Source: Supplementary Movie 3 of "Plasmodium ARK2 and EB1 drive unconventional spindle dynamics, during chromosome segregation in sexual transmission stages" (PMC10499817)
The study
The authors examine where ARK2, one of three divergent Aurora-related kinases of this rodent malaria parasite, is located and what it does in the sexual stages that develop in the mosquito. In male gametogony, an activated male gametocyte replicates its genome three times (1N to 8N) in about 8 min without nuclear division, before male gametes form.

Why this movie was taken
It belongs to the basic live-imaging description of ARK2 and is the latest of three short time-lapses, each covering a different time window. The parasites carry ARK2 tagged with GFP at its own gene (green); DNA is stained with Hoechst (blue). Purified gametocytes were activated in ookinete medium and imaged live with a 63x oil objective on a fluorescence microscope. One view of a gametocyte, 6 to 8 min after activation. The films were kept short because of photobleaching. Frame interval and scale are not stated for this movie; no clock or scale bar is visible in the frames supplied.

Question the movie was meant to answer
Where is ARK2-GFP relative to the DNA in this late window, and does its shape, number or position change over time?

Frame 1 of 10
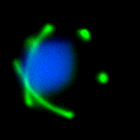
This is an activated male gametocyte of *Plasmodium berghei*, a cell that in about 8 min copies its genome from 1N to 8N in one undivided nucleus before making flagellated gametes. From other work, each replication round is paired with a spindle assembled inside an intact nuclear envelope; intranuclear spindle poles are coupled to cytoplasmic basal bodies, from which axonemes grow. Aurora kinases elsewhere regulate spindles and chromosome attachment. Here ARK2-GFP, tagged at its own gene, reports where this divergent kinase sits relative to Hoechst-stained DNA, and whether that arrangement changes.

The cell is already late in the programme, and its DNA remains one rounded mass, with no sign of nuclear division. ARK2 is concentrated in discrete structures rather than spread through the DNA: slender, gently bent rods run along one side of the mass and appear to cross there, their ends often brighter and reaching beyond it. Two compact foci lie apart from the DNA on the opposite side. The rods are probably extended spindles, with ARK2 enriched toward their poles. The foci could be separated poles, short spindles or spindles seen end-on; one focal view cannot decide, nor give a reliable spindle count. Without a microtubule marker, axonemal association cannot be excluded from this frame alone.

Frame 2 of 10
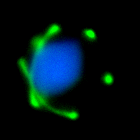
The gametocyte is losing ARK2 from the middles of its crossing rods while their ends hold or gain it, as expected if spindle bridges are starting to part. ARK2 at the crossing drops by a third or more and along the curved shaft of the long lower rod by about half, while that rod's compact end stays strong and the neighbouring end beside the DNA strengthens. The strand skirting the DNA above the crossing keeps about its earlier signal. A general fade cannot explain such a local loss, though a slight tilt could dim the shafts. From other work, the kinetochore marker NDC80 forms a bridge across the nucleus whose halves separate and contract into foci [PMC7340582]. The long rod runs past its neighbour's end to the crossing, so these two lower ends probably belong to different rods.

The ARK2 structures drift roughly together, but the Hoechst signal moves about 60% further. The faint haze over the DNA moves with the ARK2 structures, so separate exposures of a moving cell probably cause much of this, rather than chromosomes sliding past spindles. The number of recognisable structures is unchanged, no rod clearly lengthens, and the DNA stays one undivided mass.

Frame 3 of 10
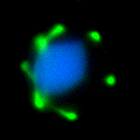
The ARK2 bridges are now breaking in their middles, and ARK2 is increasingly held at their ends, as expected if late spindles are losing or thinning their central microtubules while the poles persist. The long lower rod has a faint gap between the crossing region and its bright end, the strand skirting the DNA has largely faded, and the compact patches above and below on that side are stronger. The side focus is the exception: it is dimmer and more compact, and a strand still joins it along the DNA edge to the lower patch. A second interval of the same trend supports redistribution, though tilt or focus remains possible. The haze over the DNA is also stronger, so display scaling may account for some of the patch gain, but not for the loss from the shafts.

The lower patch and the bright lower end come about 14% closer together. They ended different rods when the rods were intact, so this need not mean that a spindle is shortening. About seven ARK2 concentrations are visible, close to the eight poles expected of four third-round spindles, but the crossing leaves their pairing uncertain. The DNA remains a single mass with ARK2 mainly at its periphery.

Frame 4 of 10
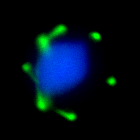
ARK2 stays concentrated at the ends of the broken rods, with the gap beside the bright lower end almost complete. The lower patch and that end have drawn about 10% closer, mainly because the patch beside the DNA moved. As they are probably ends of different rods, this does not measure spindle length. The same movement takes the lower patch about 6% further from the upper patch. If those two are poles of the crossing spindle, its halves could be moving apart, but their pairing is unproven and a tilt could do the same.

The side focus is rounder, but a faint strand still links it along the DNA edge to the lower patch, so that connection has not been lost. The haze over the DNA and the two separate foci have dimmed together, while the upper patch has not. Focus, bleaching or display scaling could lower the haze, so it does not establish that ARK2 is leaving the nucleoplasm. The ARK2 layout hardly turns as a whole. About seven concentrations persist around one undivided DNA mass.

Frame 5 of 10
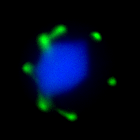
The link between the side focus and the lower patch is losing ARK2. The strand along the DNA edge has thinned to a faint trace beside the side focus, which is rounder and slightly fuller. That focus gained while most other structures dimmed, so uniform bleaching cannot explain it. ARK2 may be withdrawing from a thinning spindle shaft onto one pole, or the focus may simply be coming into focus.

The lower patch has lost about 40% of its signal and looks more diffuse, so ARK2 is not building up steadily at every end. Loss of ARK2 there, bleaching or a small tilt could all contribute. The lower patch and the bright lower end have hardly changed their spacing, and other possible pole pairs change by only a few per cent, so there is no convincing pole separation in this interval. The haze over the DNA falls again, but it varies with focus and display scaling and need not mean nucleoplasmic loss. The seven concentrations persist around one undivided DNA mass, so the pole-like arrangement is stable even as its connections fade.

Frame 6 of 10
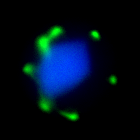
The gametocyte turns slightly as a unit, by about 3 degrees, carrying its ARK2 structures round with the DNA: those above shift one way, those below the opposite way, and the side focus and the separate foci follow the same turn. Most of this movement is therefore not poles travelling over the chromosomes. The outer end of the upper rod is the exception. It moves further than the turn predicts and comes about 12% closer to its neighbouring patch, while the connecting ARK2 becomes shorter and stronger. This could be a shortening spindle, but two poles of different spindles drawing together, or tilt of a rod, would look the same.

The haze over the DNA has risen again, with several ARK2 structures, and the strand by the side focus is somewhat easier to see. Bleaching cannot reverse, so focus or display scaling probably explains part of the earlier fading. The lower patch does not share this recovery, and the gap between it and the lower end remains, so local loss of ARK2 there is still plausible. About seven concentrations still surround one undivided DNA mass.

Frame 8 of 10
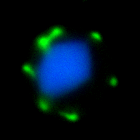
The gametocyte still holds ARK2 in short, pole-like structures around one undivided DNA mass, with no sign of poles being driven apart. The upper pair now reads as a compact dumbbell: two strong ends, a further 10% closer, joined by a clear ARK2 bridge, while the tail running down along the DNA has shrunk. This fits a short spindle retaining central microtubules. The shrinking tail also fits a half-spindle contracting onto its own pole beside a pole of another spindle, with the two overlapping in projection. The other concentrations mostly shift as if the cell is turning back a little.

The side focus has become a short rod pointing toward the DNA, so its earlier rounding was probably partly orientation or focus rather than steady withdrawal of ARK2 onto a pole. Its strand to the lower patch is almost lost, and that patch is smaller and dimmer. The Hoechst signal over the DNA itself is unchanged, and only the faint haze overlying it is stronger, so nothing here suggests new DNA synthesis. A change in focus could still contribute to the ARK2 differences.

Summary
The activated male gametocyte copies its genome in an undivided nucleus, and from other work each round uses a spindle inside an intact nuclear envelope. At 6 to 8 min it should be in its third and last round. The frame interval is unknown, so events can only be placed by frame.

ARK2 begins in slender, crossing rods, probably spindles, along one side of the DNA, with two separate foci opposite (frame 1). ARK2 then falls at the crossing and along the long lower shaft (frame 2). By frame 3 the shafts are interrupted and ARK2 sits in about seven peripheral concentrations. The last strand, from the side focus to the lower patch, fades by frame 5. To frame 10 this layout persists: the cell turns slightly, the side focus alternates between round and rod-like, and the upper pair draws together into a short dumbbell.

The DNA never divides. The sequence fits spindle bridges parting in their middles while poles persist. The same study's film of the 3 to 4 min window shows two ARK2 bridges thinning and parting into four foci, and NDC80 bridges split and contract similarly [PMC7340582].

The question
The movie answers this partly. Location is clear: concentrated ARK2 lies in discrete structures at or beyond the DNA edge (frames 1 to 10). A faint haze over the DNA varies with focus and display scaling and may be dye bleed-through, so it does not measure nuclear ARK2. Shape changes clearly as long, crossing rods give way to short rods and patches, mostly between frames 1 and 5. About seven concentrations are recognisable from frame 3 onward, with no convincing gain or loss. This is close to eight poles, but one focal view cannot give a true count. Most positions change little after frame 5 beyond slight turning, except in the upper pair. With no microtubule, pole or axoneme marker, the movie does not establish that these are spindles.

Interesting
First, the crossing rods lose their middles without shortening. The lower patch and lower end converge by frame 4, but they ended different rods. The two ways of pairing the rod ends give spans that either hold or grow by about a tenth between frames 2 and 5, apart from a 6% drop between the side focus and lower end. Breakage in the middle is therefore likelier than shortening. Confidence is low to moderate, because tilt and pairing are unresolved. Fast three-dimensional imaging of ARK2 with tubulin and a pole marker would test it.

Second, the ends of the upper pair approach by about 40% between frames 3 and 10, yet their ARK2 link persists. A short spindle may be contracting, or poles of two neighbouring spindles may be drawing together. Confidence that they approach in projection is high, but in the cause it is low. Tracking each spindle in three dimensions would show this.

Third, neighbouring structures differ at the same moment: the lower rod has parted by frame 4, the side strand fades by frame 5, and the upper link remains. Spindles sharing one nucleus may finish asynchronously, as reported for NDC80 [PMC7340582]. Confidence is low, as overlapping poles could imitate a link. The DNA mass also lengthens slightly, but its early approach to the separate foci mirrors its withdrawal from structures on the other side, and part is probably a channel offset in a moving cell. It is not evidence that chromosomes are being pulled.

